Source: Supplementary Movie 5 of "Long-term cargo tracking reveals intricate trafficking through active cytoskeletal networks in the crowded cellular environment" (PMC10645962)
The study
The authors use label-free interferometric scattering (iSCAT) microscopy to localize and track many unlabelled intracellular cargos in living COS-7 cells (monkey kidney fibroblast line), and map where they travel.

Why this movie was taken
It follows cargo traffic at the edge of one COS-7 cell with no drug treatment; cells had been fed 20-nm fluorescent polystyrene beads, but this is not a fluorescence movie. Each frame is a computed map, not a raw image: moving cargos are detected in time-differential iSCAT images taken at 50 Hz, and their positions are summed over 180 s (9,000 raw frames). Maps are spaced 60 s apart. Colour is the localization count per pixel, apparently dark blue for few or none up to red for many (no colour key in the frames). Stationary or randomly jiggling objects are largely suppressed. Single panel, 31 frames, printed clock 0 to 30 min. The cell body lies towards the upper right; the paper notes fluctuating debris outside the cell, which can also give signal. Raw pixels are about 40 nm; the scale bar length is not stated.

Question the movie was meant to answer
How is directed cargo traffic distributed in this part of the cell, and does that distribution change over about 30 min?

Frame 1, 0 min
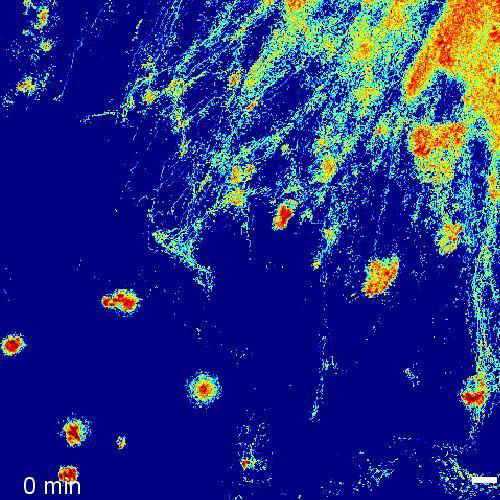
This is the edge of a COS-7 fibroblast, where the cytoplasm thins out and becomes a transport network. In such cells kinesins generally carry endosomes, lysosomes and other vesicles outward along microtubules, dynein brings them back toward the cell centre, and myosins make shorter moves on actin. Light scattering reveals these cargos without labels, so the map shows where moving material went over three minutes, but not its identity, direction or motor. Repeating the map asks whether the cell keeps its routes or redistributes its traffic over half an hour.

At the start, the cell is already transporting actively and unevenly. Localizations crowd toward the cell body, where single routes cannot be separated, then fan out into thin, roughly parallel and crossing tracks toward the margin, probably following microtubules. Compact high-count patches along these routes may be places where cargos pause, cross or jostle locally. Cargo-poor gaps sit beside the busiest region, perhaps because something excludes vesicles or few tracks enter. A bundle of tracks also runs far from the cell body, suggesting a long, narrow process. At the outer margin, a short oblique band could be cargo or moving membrane. The isolated compact spots beyond the cell are most likely fluctuating debris, not traffic.

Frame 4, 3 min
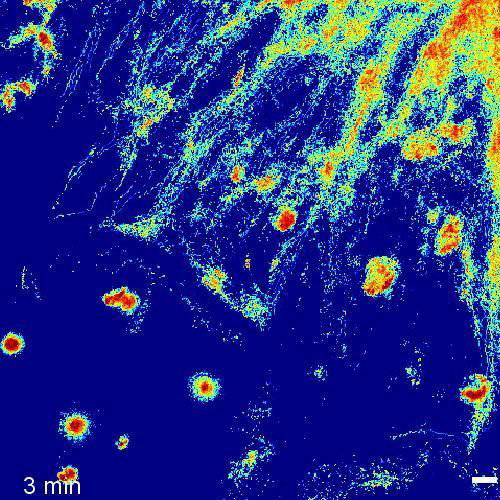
The cell is rerouting traffic within minutes, gathering it into fewer streams while extending its reach. The 0 and 3 min maps share almost no raw data, so this is not one set of movements counted twice. Near the cell body, broad traffic gives way step by step to a strong stream running toward the margin, while neighbouring zones empty and the dense patch beside the original gap shrinks and splits. Cargos are probably concentrating on bundled microtubules, although shifting organelles or changing cell thickness could also steer them.

The oblique marginal band lengthens outward and ends in separate clusters, with new tracks reaching the outermost one; tracks on the opposite flank also extend into formerly empty space. Debris outside the cell stays put, so stage drift is not the cause. A moving membrane edge, probably actin-driven protrusion with cargo following, now looks likelier than cargo alone. One thin outlying track fades, so routes are also lost or fall idle.

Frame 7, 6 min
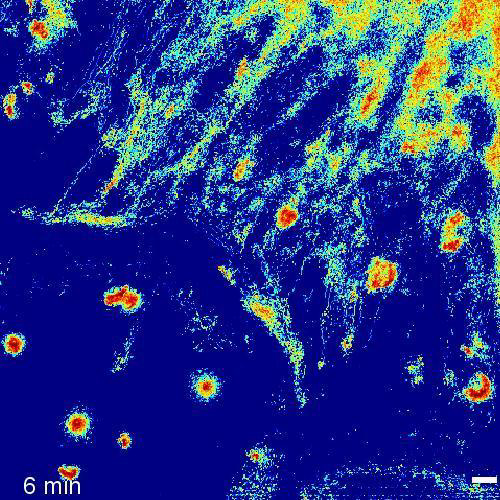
The cell is now feeding traffic into two pointed extensions that grow from the two ends of what was a single oblique marginal band, while other routes empty. The band's inner end now points away from its old outer end: its dense signal moves steadily along the margin, away from the other extension, and a strengthening stream from the interior reaches it. At the old outer end, one edge cluster dwindles as its neighbour stretches into a tapering point, most of that gain coming between 5 and 6 min. The stretch between the two ends loses its traffic and becomes a concave margin. Thin new tracks also run outward beside the point and end in small hotspots. This fits two protruding tips that microtubules and cargo enter, with the edge between them pulled back and perhaps held concave by adhesion and tension; moving membrane itself may add signal.

Nearer the cell body, the strong stream seen at 3 min loses its outer half to scattered patches, so it was not a lasting trunk route. The neighbouring stream merges with dense patches around cargo-poor holes, possibly organelles or vacuoles. The far process loses its outermost tracks, so it has either retracted or stopped receiving cargo.

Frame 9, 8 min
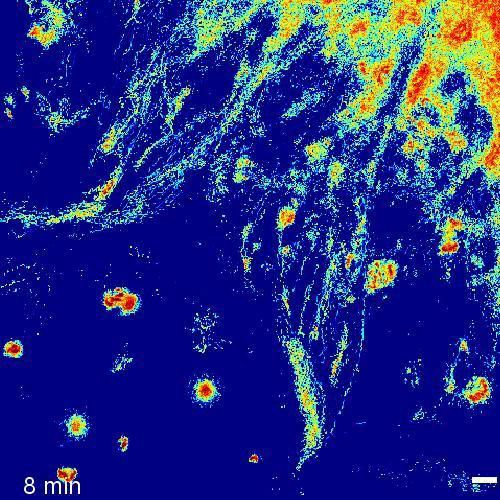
The cell is drawing out its two extensions while the margin between them empties of traffic. The tapering point keeps advancing, and its base moves too: the 6 min cluster there has cleared, and the dense signal has shifted bodily outward, its centre moving about 3 µm in two minutes if each map pixel is one 40 nm raw pixel. It now fills only the outer part. A travelling front fits better than material accumulating at a fixed site. It could be a packed group of cargos moving together, cargo-filled cytoplasm or the shifting membrane edge.

Behind it, diffuse signal thins to leave several nearly parallel tracks, with a fine line along the far flank, all converging toward the tip. This looks like a microtubule array aligning with a narrowing protrusion, though fewer wandering cargos could also unmask existing tracks. The other extension now carries a continuous curved stream beyond the field, while its straight outlying route fades.

Nearer the cell body, dense patches broaden and merge as the intermediate cytoplasm clears. Cargo could be returning inward, or peripheral cytoplasm thinning; the map cannot give net direction. A narrow stream still links the two zones. Because successive maps overlap, the real changes may be more abrupt.

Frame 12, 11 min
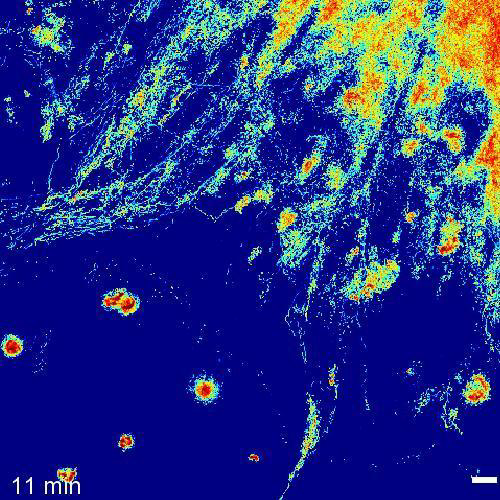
The cell now treats its two extensions oppositely, widening one and starving the other. In the marginal extension, the single curved stream opens into many fine, nearly parallel tracks, and its inner and far flanks fill with traffic. Cargos are probably using a splaying microtubule array in a broadening sheet of cytoplasm, although existing tracks could simply be carrying more cargo.

The tapering extension first sends a hair-thin line out of the field by 9 min. Its parallel tracks then collapse into a narrow neck that is almost empty by 11 min, leaving a shrinking cargo-rich segment beyond it. Traffic gathers at its base instead, where a compact patch spreads obliquely along what may be the new margin. Cytoplasm seems to be draining back while the tip stays tethered, perhaps by adhesion. Earlier notes read this as steady protrusion; a strand thinning during edge retraction now fits at least as well, though lost signal alone cannot prove that membrane withdrew.

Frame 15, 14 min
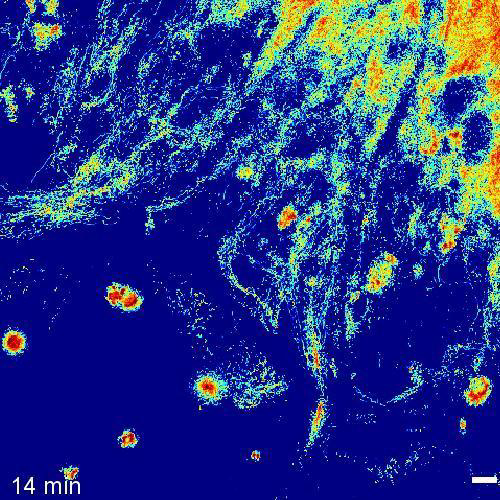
The cell has reopened the tapering extension it seemed to be starving. By 12 min traffic again bridges the neck, and parallel tracks then converge into it, leaving a high-count spot there by 14 min. Meanwhile the thin outer line disappears and the cargo-rich segment shortens toward the cell. Microtubules probably persisted through the neck while the distal strand pulled in or emptied, so the near-empty neck at 11 min was a lull, not a lost route.

Beside this base, a curved track appears at 13 min and strengthens, and a diffuse patch develops against a debris spot at 14 min. With the faint arcs beyond the tracks, this suggests thin, moving membrane, perhaps actin-driven, reaching farther than the cargo routes; the earlier notes may have placed the margin too far inward.

Near the cell body, cargos now thread between two rounded voids where one irregular gap lay, consistent with large organelles or vacuoles that traffic skirts. The marginal extension's splayed tracks gather into a denser band.

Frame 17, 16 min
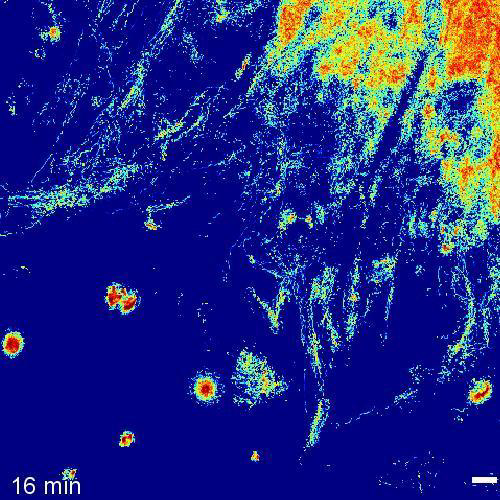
The cell is clearing traffic from its intermediate cytoplasm and from both extensions while keeping it dense near the cell body. The thinning is steady from 14 to 16 min, and already about half complete at 15 min: the broad web breaks into sparse tracks, compact patches fade, and the band next to the cell body becomes denser with a steeper outer border. Cargos are probably returning inward or pausing, although the maps cannot show direction. Lower detection is unlikely to explain this, because free debris changes far less and the inner band strengthens. The compact patch at the tapering extension's base loses more than half its signal, so it weakens together with the cell's traffic.

The tapering extension keeps only a few tracks through its neck, and its hotspot fades. Beside it the curved route disappears, leaving a V-shaped remnant, while slender tracks persist nearby and a curved route strengthens on the far flank. Selected microtubule routes thus appear to outlast the general decline.

Beyond the cargo tracks, the diffuse patch beside the debris enlarges by 15 min and stays large at 16 min, so it does not depend on the same traffic; moving membrane remains the likelier source. The concave outer arc gives way to a straighter, more distal line reaching toward the tip segment, perhaps membrane advancing between anchored points. One rounded void largely fills, so it was not a fixed, impenetrable organelle.

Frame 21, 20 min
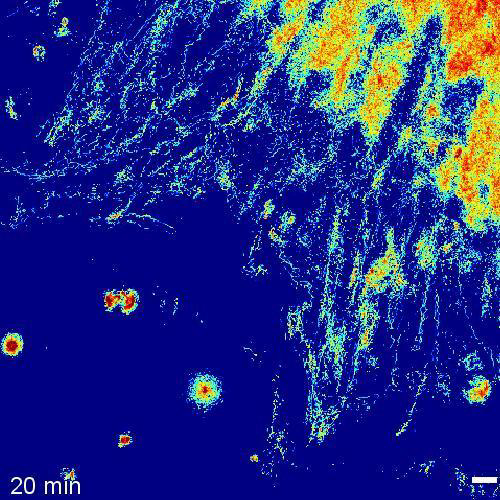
The cell is sending traffic back into the tapering extension but not yet into the rest of its cleared periphery. The tapering extension is still sparse at 17 min; from 18 min long tracks converge on its tip, and by 20 min a broad wedge of them fills it. The tip barely advances, suggesting cargo reloading onto microtubules behind an anchored end, although new microtubule growth could look the same. A compact patch at the wedge's base regains its signal as these routes refill, perhaps where cargos pause or cross.

The marginal extension loses its dense band by 17 min, and by 20 min it carries little more signal than at 16 min, spread over a wide, sparse, crossing mesh. The intermediate zone also stays thin. The recovery is therefore local, which argues against one signal refilling the whole edge at once. The far-flank curved route, which had seemed selected to persist, gives way to straighter tracks. The diffuse patch beside the debris shrinks and is nearly gone by 19 min, fitting a transient membrane fluctuation better than cargo; from 18 min faint specks lie nearer the tip, beside a second, smaller debris spot.

Near the cell body, traffic divides into pointed lobes around a cargo-poor corridor that nearly doubles in width, possibly a region that excludes vesicles.

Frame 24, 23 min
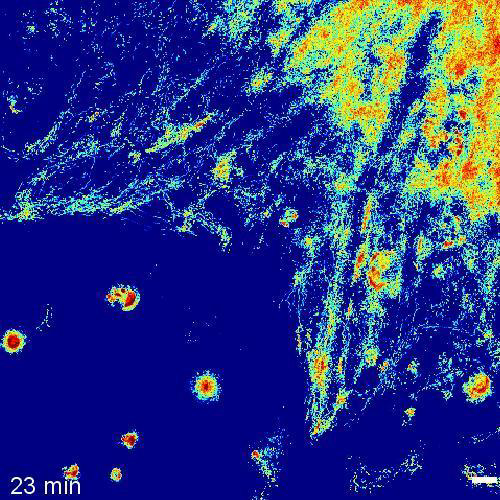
The cell is reconnecting its periphery with the cell body and concentrating traffic into denser routes. Between 21 and 23 min, tracks refill the intermediate zone, forming nearly continuous streams into the tapering extension. Within it, traffic condenses along the concave flank and a hotspot builds behind the almost stationary tip, probably where cargos queue or turn on bundled microtubules. An elongated high-count streak lies beside the base patch at 21 and 22 min; at 23 min a second one appears farther in on nearly the same line. One elongated organelle, perhaps a mitochondrion, may be moving inward in steps, or separate cargos may be shuttling along short tracks.

The marginal extension thins its distal mesh while loading a dense band along the concave margin, which becomes smoother. This fits microtubules following a tensioned edge, although cytoplasm moving into that edge could contribute.

Near the cell body, lobes blend, the second void of the earlier pair also fills with traffic, and a dense lobe builds toward the wedge's base. Tracks cross the corridor's outer end, so the earlier widening has not continued and that part does not permanently exclude cargo. Beyond the tip, a diffuse patch appears at 23 min beside the smaller debris spot, not the one flanked earlier, suggesting that thin membrane fluctuates at more than one place along this edge.

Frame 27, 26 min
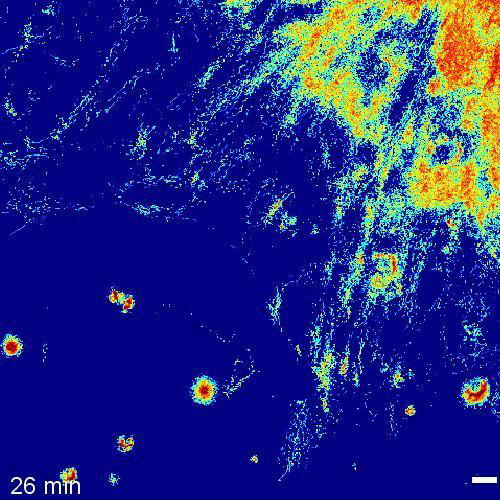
The cell is again withdrawing or idling peripheral traffic while the zone near the cell body grows busier. The outer routes hold through 24 min, then unravel: the concave-margin band thins and breaks into sparse fragments by 26 min, while the tapering extension keeps its streams through 25 min before they thin and its tip hotspot dims. The intermediate zone nearer the cell body keeps its tracks, so the loss is mainly distal. Repeated filling and clearing suggests tracks used intermittently, though microtubule loss is possible. The outer streak beside the base patch fades while the inner one stays in place until 25 min, as expected if an elongated organelle moved inward and stopped, although separate cargos remain possible.

Cargo retreat does not mean the whole edge retracts. A diffuse fan bridges the tip and debris at 24 min, then narrows and detaches by 26 min, while faint lines reach into the bay between extensions. These are probably thin, actin-driven membrane or retraction fibres, with few cargos.

Near the cell body, tracks encroach on the corridor. The two earlier voids stay filled, but two new cargo-poor spots become rounder and clearer, one inside the inner lobe and one ringed by high counts beside the corridor, consistent with organelles or vacuoles that cargos skirt. The patch at the wedge's base resolves into a hollow ring, so one large, jostling object fits better than a cargo crossing point; debris spots outside the cell form similar rings and crescents, so its shape cannot tell organelle from debris.

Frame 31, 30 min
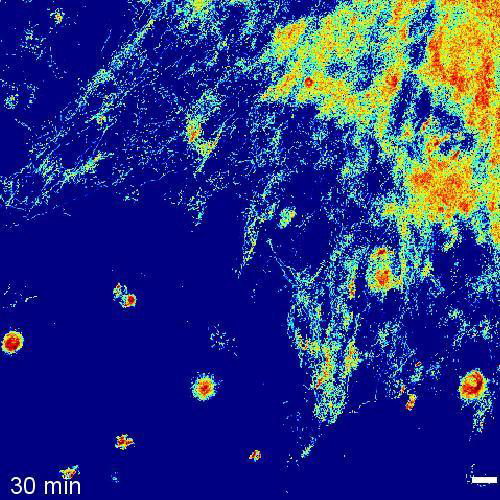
The cell is reloading its periphery once more, but unequally. Recovery starts in the tapering extension: its flank tracks strengthen from 27 min and fill a dense, blunt wedge by 30 min, back to the signal of its 22 to 23 min peak. The marginal extension follows, gaining long parallel tracks mainly after 28 min and a dense curved patch farther in, yet it ends at only about half the signal it carried at 5 or 12 min. The wedge's quick refilling suggests cargo returning to surviving microtubules, though regrown ones could contribute.

Beyond the wedge, the diffuse fan is largely gone by 27 min, leaving a fine strand, perhaps a retraction fibre. Between the extensions, a pointed spur of traffic appears at 29 min and lengthens. Thin arcs border the wedge at 30 min, consistent with membrane held between anchored points.

Near the cell body, the lower void's ring breaks up and the upper void shrinks, so rigid vacuoles now look less likely. The hollow ring at the wedge's base elongates and partly fills without leaving its place, fitting a large organelle, a cargo cluster or debris held against the cell.

Over 30 min, the inner region does more than stay busy: its dense zone ends about half again as large as at the start, while peripheral traffic is repeatedly redistributed and, in the marginal extension, reduced.

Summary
This COS-7 edge works as a persistent traffic zone beside the cell body feeding a changeable peripheral network. Unlabelled vesicles and organelles probably move on microtubules driven by kinesin and dynein, while actin reshapes the margin; the map identifies none of these directly. At 0 min, traffic is dense near the cell body and fans into thin tracks, including one far process that loses its outer traffic by 6 min. From 3 min the two ends of one marginal band move apart as two extensions, flanking a concave margin by 8 min. The tapering one narrows to a near-empty neck at 11 min, reopens by 14, thins again by 16–17, refills by 20–23, thins again at 26–27 and forms a blunt wedge by 30. The marginal extension follows its own course: it splays at 11 min, thins steadily after 13, stays sparse until 20, loads its concave border at 23, fades at 26 and regains some long tracks by 30. The wedge ends shorter than the extension was at 8 min, so its growth was not sustained. The inner dense zone dips to a minimum at 5 min, then spreads until it is about 1.8 times larger at 30 min, with shifting cargo-poor gaps.

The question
Largely answered for this cell. Traffic is clearly uneven: dense beside the cell body and confined to aligned, crossing tracks farther out (0, 8, 23 and 30 min). Its distribution also changes clearly, through narrowing and refilling of the tapering extension (8, 11, 14 and 23 min) and peripheral clearing and partial recovery (16, 20, 26 and 30 min). The marginal extension's share of all signal falls from about a fifth at 5–6 min to a tenth at 30 min; across the maps it tends to be low when the inner zone is strong. Most debris outside the cell stays put and keeps steadier signal, making stage drift or lost detection unlikely as the main cause. The movie does not reveal direction, cargo identity, motors or microtubules, and counts are not flux, because slow or jiggling objects also contribute. Neighbouring maps share two-thirds of their data, blurring timing, and the cell body itself could be spreading into the field.

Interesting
Peripheral traffic fills and clears repeatedly (11–30 min), but the two extensions are not synchronous: at 18–20 min the wedge refills while the marginal extension stays sparse. The fluctuation is convincing; regular cycling is not. Cargo supply could pulse, or microtubules could regrow locally. In the same study's nocodazole map, compact patches dominate but some fine lines remain, so it supports microtubule routes only weakly here. Simultaneous tubulin imaging, directional tracking and low-dose nocodazole would separate these.

Between 6 and 9 min a dense segment travels outward inside the tapering extension and then stalls. Packed cargos moving together, which the study's supplement describes elsewhere in its data, or a protruding edge could both do this. Single-cargo tracks with a membrane label would decide.

The compact patch at the wedge's base stays in nearly the same place from 0 to 30 min, while routes around it change; another near the concave margin does too. Their fixed position and ring shape fit debris, but both weaken strongly around 16–18 min when peripheral traffic clears, more than free debris does, which favours something coupled to the cell. I am confident of their persistence, not their identity. Membrane, lysosome and mitochondrial dyes with axial imaging could decide.

Diffuse patches and fine arcs appear beyond the tracks. Those at 14–18 and 23–26 min lie beside different debris spots, and the second site had similar signal from 0 to 6 min. Thin membrane probing debris is plausible but uncertain. Membrane and actin labels, plus debris-free substrates, would test it.

